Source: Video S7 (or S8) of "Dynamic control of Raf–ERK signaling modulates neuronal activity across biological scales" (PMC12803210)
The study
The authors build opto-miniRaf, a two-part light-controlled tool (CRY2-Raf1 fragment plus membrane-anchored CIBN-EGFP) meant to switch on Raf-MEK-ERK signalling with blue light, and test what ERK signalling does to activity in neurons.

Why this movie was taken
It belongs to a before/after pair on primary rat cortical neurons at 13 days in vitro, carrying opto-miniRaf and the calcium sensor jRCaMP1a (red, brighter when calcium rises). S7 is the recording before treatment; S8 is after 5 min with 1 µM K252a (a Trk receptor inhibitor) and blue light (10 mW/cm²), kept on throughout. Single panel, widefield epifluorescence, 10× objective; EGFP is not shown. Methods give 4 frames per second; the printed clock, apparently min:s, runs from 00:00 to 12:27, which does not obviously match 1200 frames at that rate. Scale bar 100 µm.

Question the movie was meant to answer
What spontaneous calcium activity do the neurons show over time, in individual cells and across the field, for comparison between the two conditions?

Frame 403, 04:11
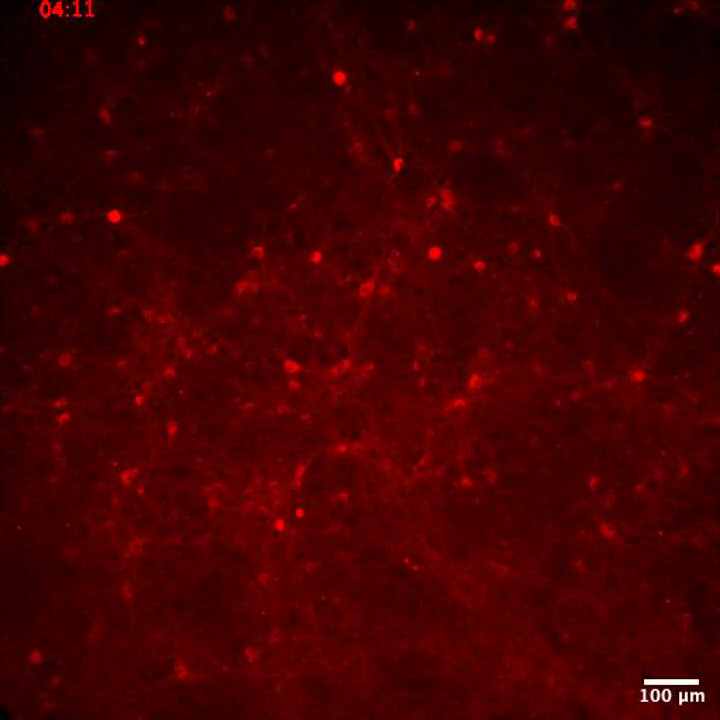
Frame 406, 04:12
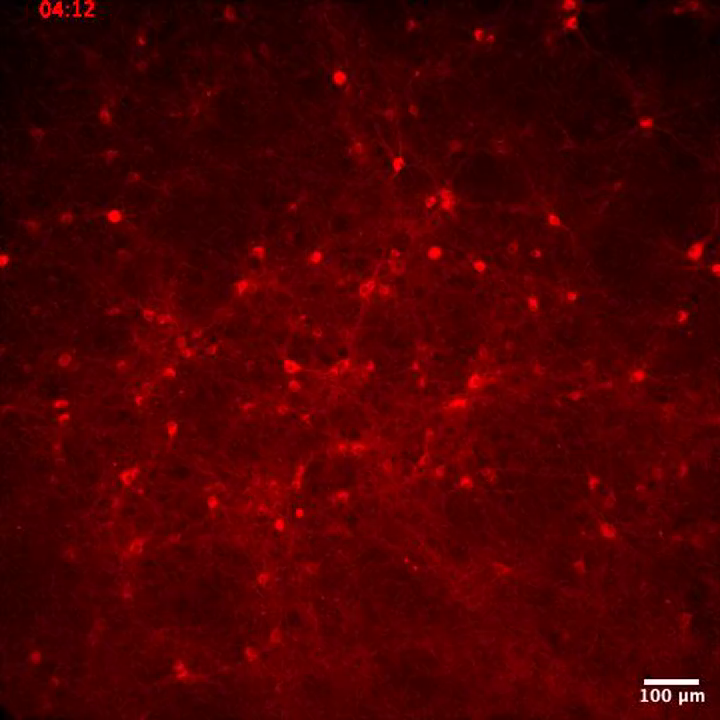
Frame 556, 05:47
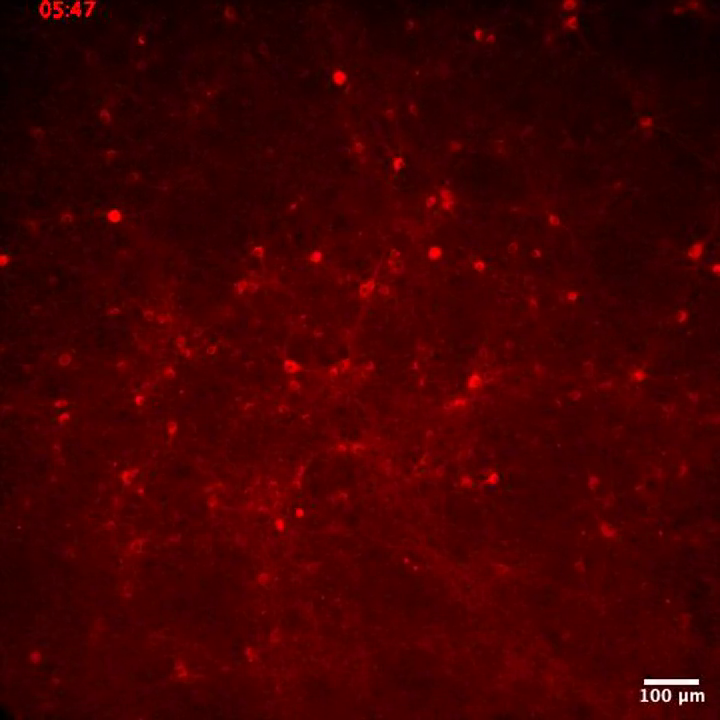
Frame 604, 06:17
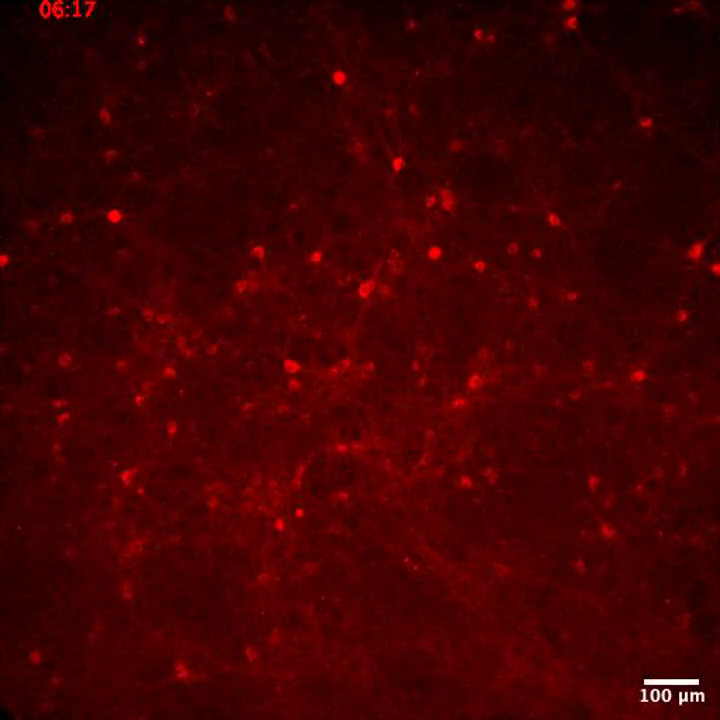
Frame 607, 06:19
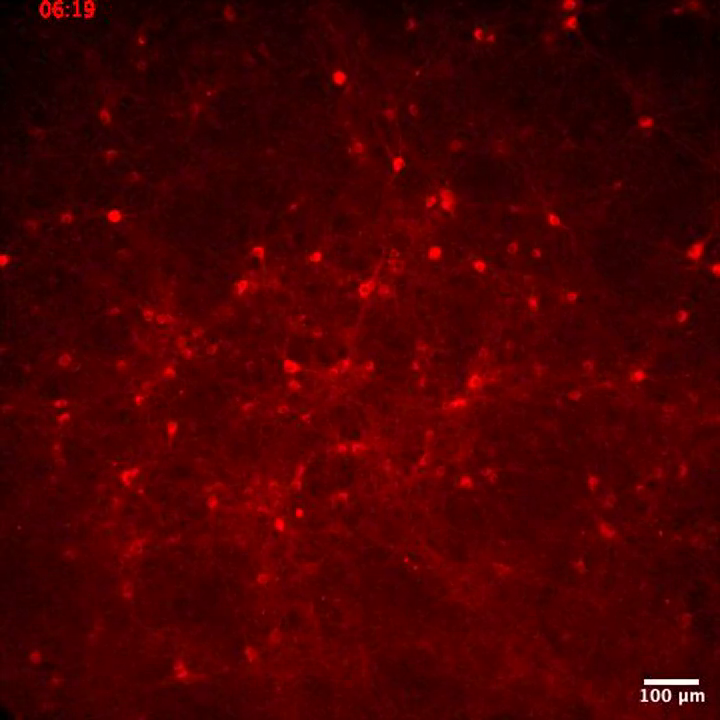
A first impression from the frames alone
Two partly separate ensembles: burst followers and cells that co-fire between bursts. The central neuron, right pair soma and often the round soma light together in a quiet mesh at 03:20, 04:17, 08:25, 09:01 and 09:59, and the first two again at 12:04. The elongated cell and strong responder stay low then and light in collective rises. The elongated cell starts with bursts in 26 of 28 transients, its adjacent round neighbour in 9 of 26. Adjacent cells therefore differ systematically, which excludes shared lamp or focus changes. Shared input, mutual synapses, or different cell class are inferences; membership is not exclusive.

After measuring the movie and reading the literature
Neurons keep their rank in joining bursts
In three fields of cultured rat cortical neurons nearly every cell fired with the shared bursts to some degree, and how closely it did so was largely kept between two recordings, as a continuous range rather than two teams.

The first reader described two groups: neurons that follow collective bursts and neurons that co-fire between them. Two tests speak against that reading. In the other recording of the same field, media-7, none of the trio's three pairs co-fires outside bursts above chance. And the supposed between-burst cells are themselves significantly coupled to bursts in both recordings.

The sighting itself is partly real. The central neuron and the right soma of the touching pair, about 280 um apart, rise at 6 of 6 quoted times; the round soma joins strongly at 5. Their correlation survives mesh subtraction. Off-burst co-firing beats time-shifted controls for central/pair-R and pair-R/round with both detectors, for central/round with one. But the mesh is not quiet at all six times: 44-48% of cells start at two of them. The cells were chosen by eye, and 91 of 3828 pairs score higher. The elongated cell follows major bursts (20 of 42 onsets, p 0.008), its round neighbour not beyond chance (10 of 39, p 0.32).

What repeats is graded. Coupling rank persists between paired recordings in 3 of 3 fields (rho 0.73, 0.71, 0.78; 155, 117 and 171 cells). I then measured coupling only to cells over 107 um away and partialled out local mesh and SNR: 0.67, 0.70, 0.74. Of the lowest third, 36/51, 28/38 and 42/56 stay low. In the best-SNR half of the main field the value drops to 0.53, so data quality contributes there. Only 11 of 155 cells in the main movie are not significantly coupled. One Gaussian suffices in 4 of 6 movies, and a second gains 0.9 and 7.3 BIC units in the others.

Off-burst co-firing exceeds controls in 6 of 6 movies at a 20% burst cut but only 2 of 4 testable at 10%, so partial bursts probably explain much of it. Pair structure in this field carries over weakly (Mantel r 0.13).

I conclude that these three fields contain a continuum of burst coupling that persists over the recordings. Cause is untested: cell class, excitability, shared input and synapses cannot be told here. The dark control shows the same persistence, so it is not an ERK effect.

The paper analyses bursts only, though Fig 3 and Fig S2 plot off-burst events and one example cell outside every burst. PMC7254676 already reports partial participation and burst-independent spikes in culture. What remains new is the per-cell persistence, a modest addition. GAD67 staining after imaging would be the next test.

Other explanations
Two partly separate ensembles: for, the correlation blocks in the main movie survive subtraction, and the seven named cells keep their high/low order in media-7; against, the trio does not co-fire there (0 of 3 pairs), coupling is graded, low-low preference reverses. 0.1.
Small or partial bursts counted as 'between bursts': for, 0.44 and 0.48 of cells starting at two quoted times, and the excess of pairs passing the stricter cut in only 2 of 4 movies; against, 1160 with 0.03. About 0.6 as the major source of off-burst co-firing; it fits the main explanation.
Residual mesh light or unequal detectability makes the rank stable: for, the drop to 0.53 in the best-SNR half and 0.50 partial unsubtracted in one field; against, distant-cell reference, partials of 0.67-0.74, other two fields. 0.1 as the main cause, likely a partial contributor.
Lamp, focus or motion: adjacent cells differ and drift is 0.2 px. Under 0.05.
GABAergic versus glutamatergic identity, shared input, mutual synapses: untested; no identity stain or paired recording in the material seen.

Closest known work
PMC7254676 (opened, passages): nearest. Calcium imaging of DIV15 mouse cultures; on average 37% of active cortical neurons join network bursts and 69% of cortical spikes are independent. Same: uneven participation and off-burst firing. Left as new: each cell's rank kept between two recordings; not seen in the passages read.
PMC4815764 (opened, passages): sub-populations in sequence within bursts of rat cortical culture; differs, within bursts and not across recordings of the same imaged cells.
PMC4673430 (opened, passages): burst-predicting channels; PMC11555060 (opened, passages): a leader neuron. Both concern burst initiation, not weak coupling.
PMC13171287 and PMC6450901 (abstracts only): weak and strong population coupling coexist in vivo; the first calls soloists and choristers extremes of a continuous spectrum. Same idea, intact cortex.

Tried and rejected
Two-class model of coupling: not clearly favoured (4 of 6 movies one class). Spatial origin: nearest-neighbour r 0.06, 0.19 (p 0.046), 0.02; rank stability survives removal of the five-neighbour mean (0.72, 0.67, 0.74). Trio in media-7: absent; central co-fired with the left pair soma instead (10 vs 4.54), not relied on because the two somata are about 16 px apart. My first statement that weakly coupled cells fire largely on their own was too wide: 144 of 155 cells in the main movie are significantly coupled. My first count of 3 of 4 movies at the 10% cut was wrong; it is 2 of 4. Strict detector missed many transients, so a second was used. Drift did not settle movie order. A check failed on syntax and was rerun as 38.

